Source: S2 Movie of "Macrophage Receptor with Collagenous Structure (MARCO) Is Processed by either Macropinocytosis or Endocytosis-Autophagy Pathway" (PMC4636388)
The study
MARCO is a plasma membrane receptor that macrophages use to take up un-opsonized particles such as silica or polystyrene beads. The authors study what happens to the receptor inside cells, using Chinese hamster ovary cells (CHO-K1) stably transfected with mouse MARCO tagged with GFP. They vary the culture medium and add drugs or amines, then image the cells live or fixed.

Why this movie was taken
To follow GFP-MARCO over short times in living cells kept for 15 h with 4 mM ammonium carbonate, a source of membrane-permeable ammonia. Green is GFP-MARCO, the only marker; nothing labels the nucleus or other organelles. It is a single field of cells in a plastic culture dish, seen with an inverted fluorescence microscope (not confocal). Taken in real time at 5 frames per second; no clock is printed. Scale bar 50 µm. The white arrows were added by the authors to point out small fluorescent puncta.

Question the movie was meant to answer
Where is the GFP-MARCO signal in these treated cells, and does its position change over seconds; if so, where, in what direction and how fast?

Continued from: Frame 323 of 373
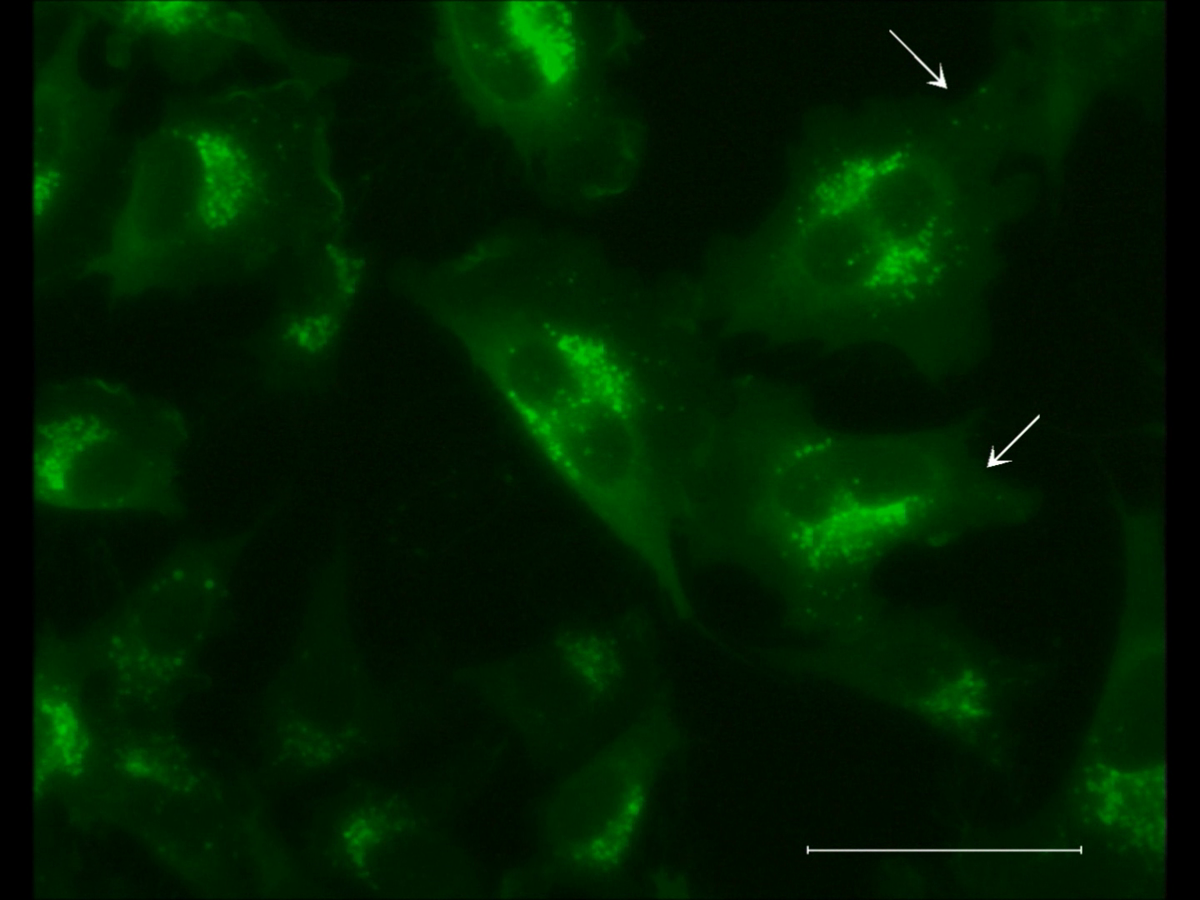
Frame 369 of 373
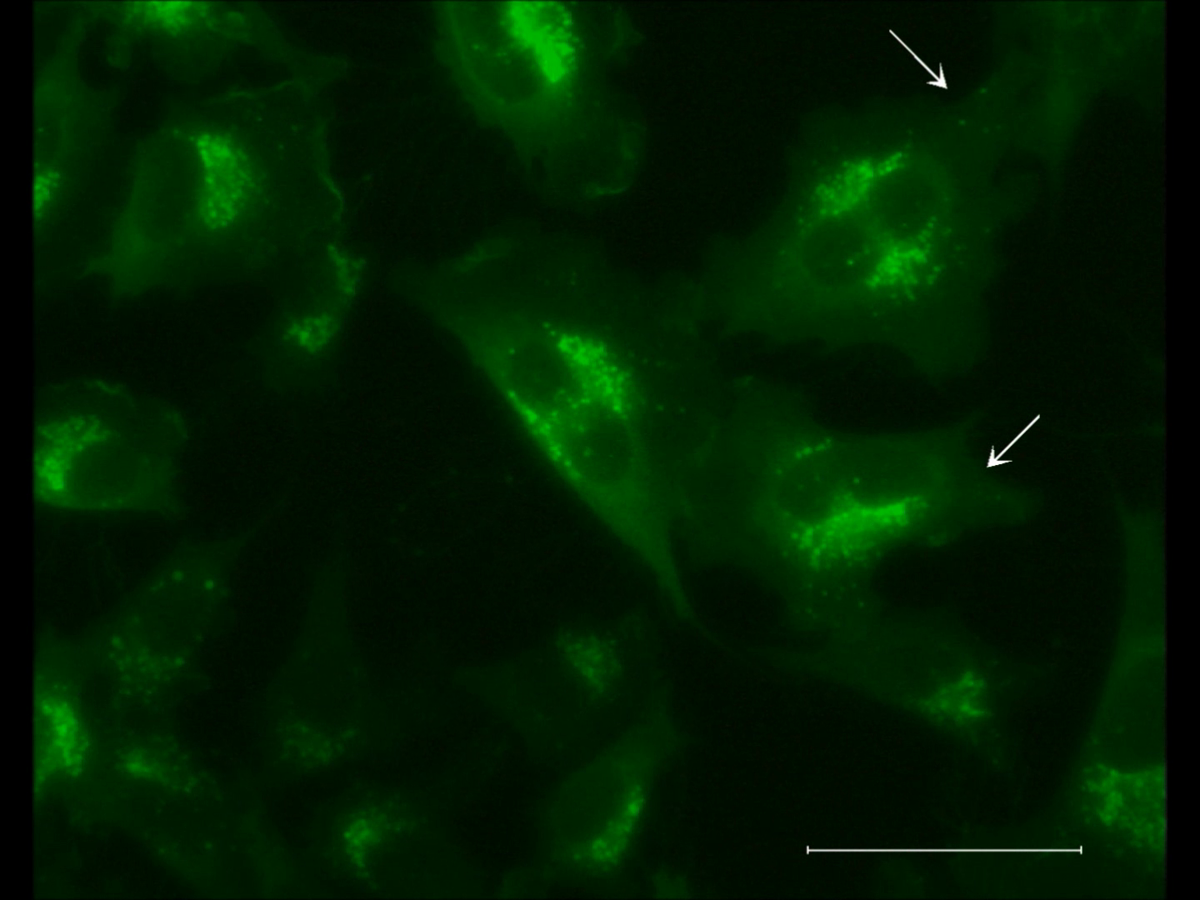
The lower arrowed cell delivers its tracked vesicle to the edge of the perinuclear store as the recording ends at about 12 s. It covers the last 1.6 µm at about 1 µm/s, completing roughly 7 µm inward at an average of 0.6 µm/s. Whether it fuses with vesicles there or simply parks beside them cannot be seen. Near the upper arrow, the other tracked vesicle keeps backing away, another 1.3 µm at 0.8 µm/s, while the margin punctum has stayed in place throughout. The top cell's vesicle returns to near the store it left.

Peripheral receptor is therefore carried in directed runs both toward and away from the nucleus, with pauses and reversals, at speeds usual for dynein and kinesin. The inward arrival shows that the store can receive new vesicles, while the bulk of it keeps its arrangement. Dynein could have gathered much of the store this way during the 15 h of ammonia, though that is a guess.

The vesicles remain small puncta without obvious large vacuoles, so any ammonia-driven swelling is modest or below widefield resolution. The lower cell's rim has shrunk to a faint, patchy crescent.

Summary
CHO cells make GFP-MARCO in the ER, send it to the surface and can internalise it into endosomes and lysosomes. After 15 h of ammonia, they hold most of the bright receptor in crowded vesicles beside the nucleus. Fainter signal, probably surface receptor, outlines the spread cells and brightens at ruffle-like rims. The vesicles are probably endosomes or lysosomes with raised pH, but no marker excludes the Golgi.

The recording lasts about 12 s, because each camera image, taken at 5 per second, fills about six file frames. Throughout, the perinuclear clusters, and the vesicle row along one nuclear edge, keep their arrangement. Sparse peripheral vesicles make directed runs. At the lower arrow, one vesicle travels about 7 µm inward and reaches the edge of the store. At the upper arrow, one punctum stays put while its neighbour moves about 7 µm, mainly toward the cell body, in 9-10 s and then backs off by about 2 µm. Other cells show outward runs. A curled rim on the lower arrowed cell shrinks and fades. Signal also dims by a few per cent overall, probably by bleaching.

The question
The movie answers this well for location and for single vesicles. Frames 1 to 369 show most bright GFP-MARCO in perinuclear vesicles, with sparse peripheral puncta and weak signal along cell outlines. The main store shows no net movement. Both arrows mark vesicles that move toward the nucleus, averaging about 0.6 µm/s (lower) and 0.7 µm/s (upper), with faster phases of 1-1.5 µm/s separated by slower ones. The upper one reverses near frame 285. In other cells, dynein-dynactin averages about 1.2 µm/s in runs of a few micrometres (PMC13016606), so intermittent dynein-driven transport fits. Inward motion is not universal: a vesicle in the central cell moves over 7 µm outward, and one in the top cell goes out about 5 µm and returns. Without untreated cells filmed at the same rate, the movie cannot attribute the location or the motion to ammonia.

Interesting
1. Vesicles carrying the receptor reverse direction in two cells, while a neighbour stays anchored. Dynein and kinesin probably share the same cargo; in reconstituted vesicles, the two motors alone produce runs, pauses and reversals (PMC10662051). Confidence is high for the reversals, moderate for the cause. Label microtubules, then inhibit dynein or depolymerise microtubules, with untreated cells alongside.

2. Cells with two nucleus-like voids divide their receptor store: the upper arrowed cell has two clusters flanking its nuclei, and the central cell adds a strip along its straight edge. Extra centrosomes or crowding by nuclei could split the store. The arrangement is clear, the cause a guess. Stain DNA, γ-tubulin, LAMP1 and a Golgi marker.

3. The curled, receptor-bearing rim of the lower arrowed cell kinks and then shrinks to a faint crescent within about 12 s, with no vesicle seen leaving. An actin ruffle may be relaxing, which could alter the receptor available to bind particles. Confidence is moderate for the shape change, low for the cause, since focus and bleaching contribute. Image an actin reporter with a plain membrane marker, using TIRF or confocal.

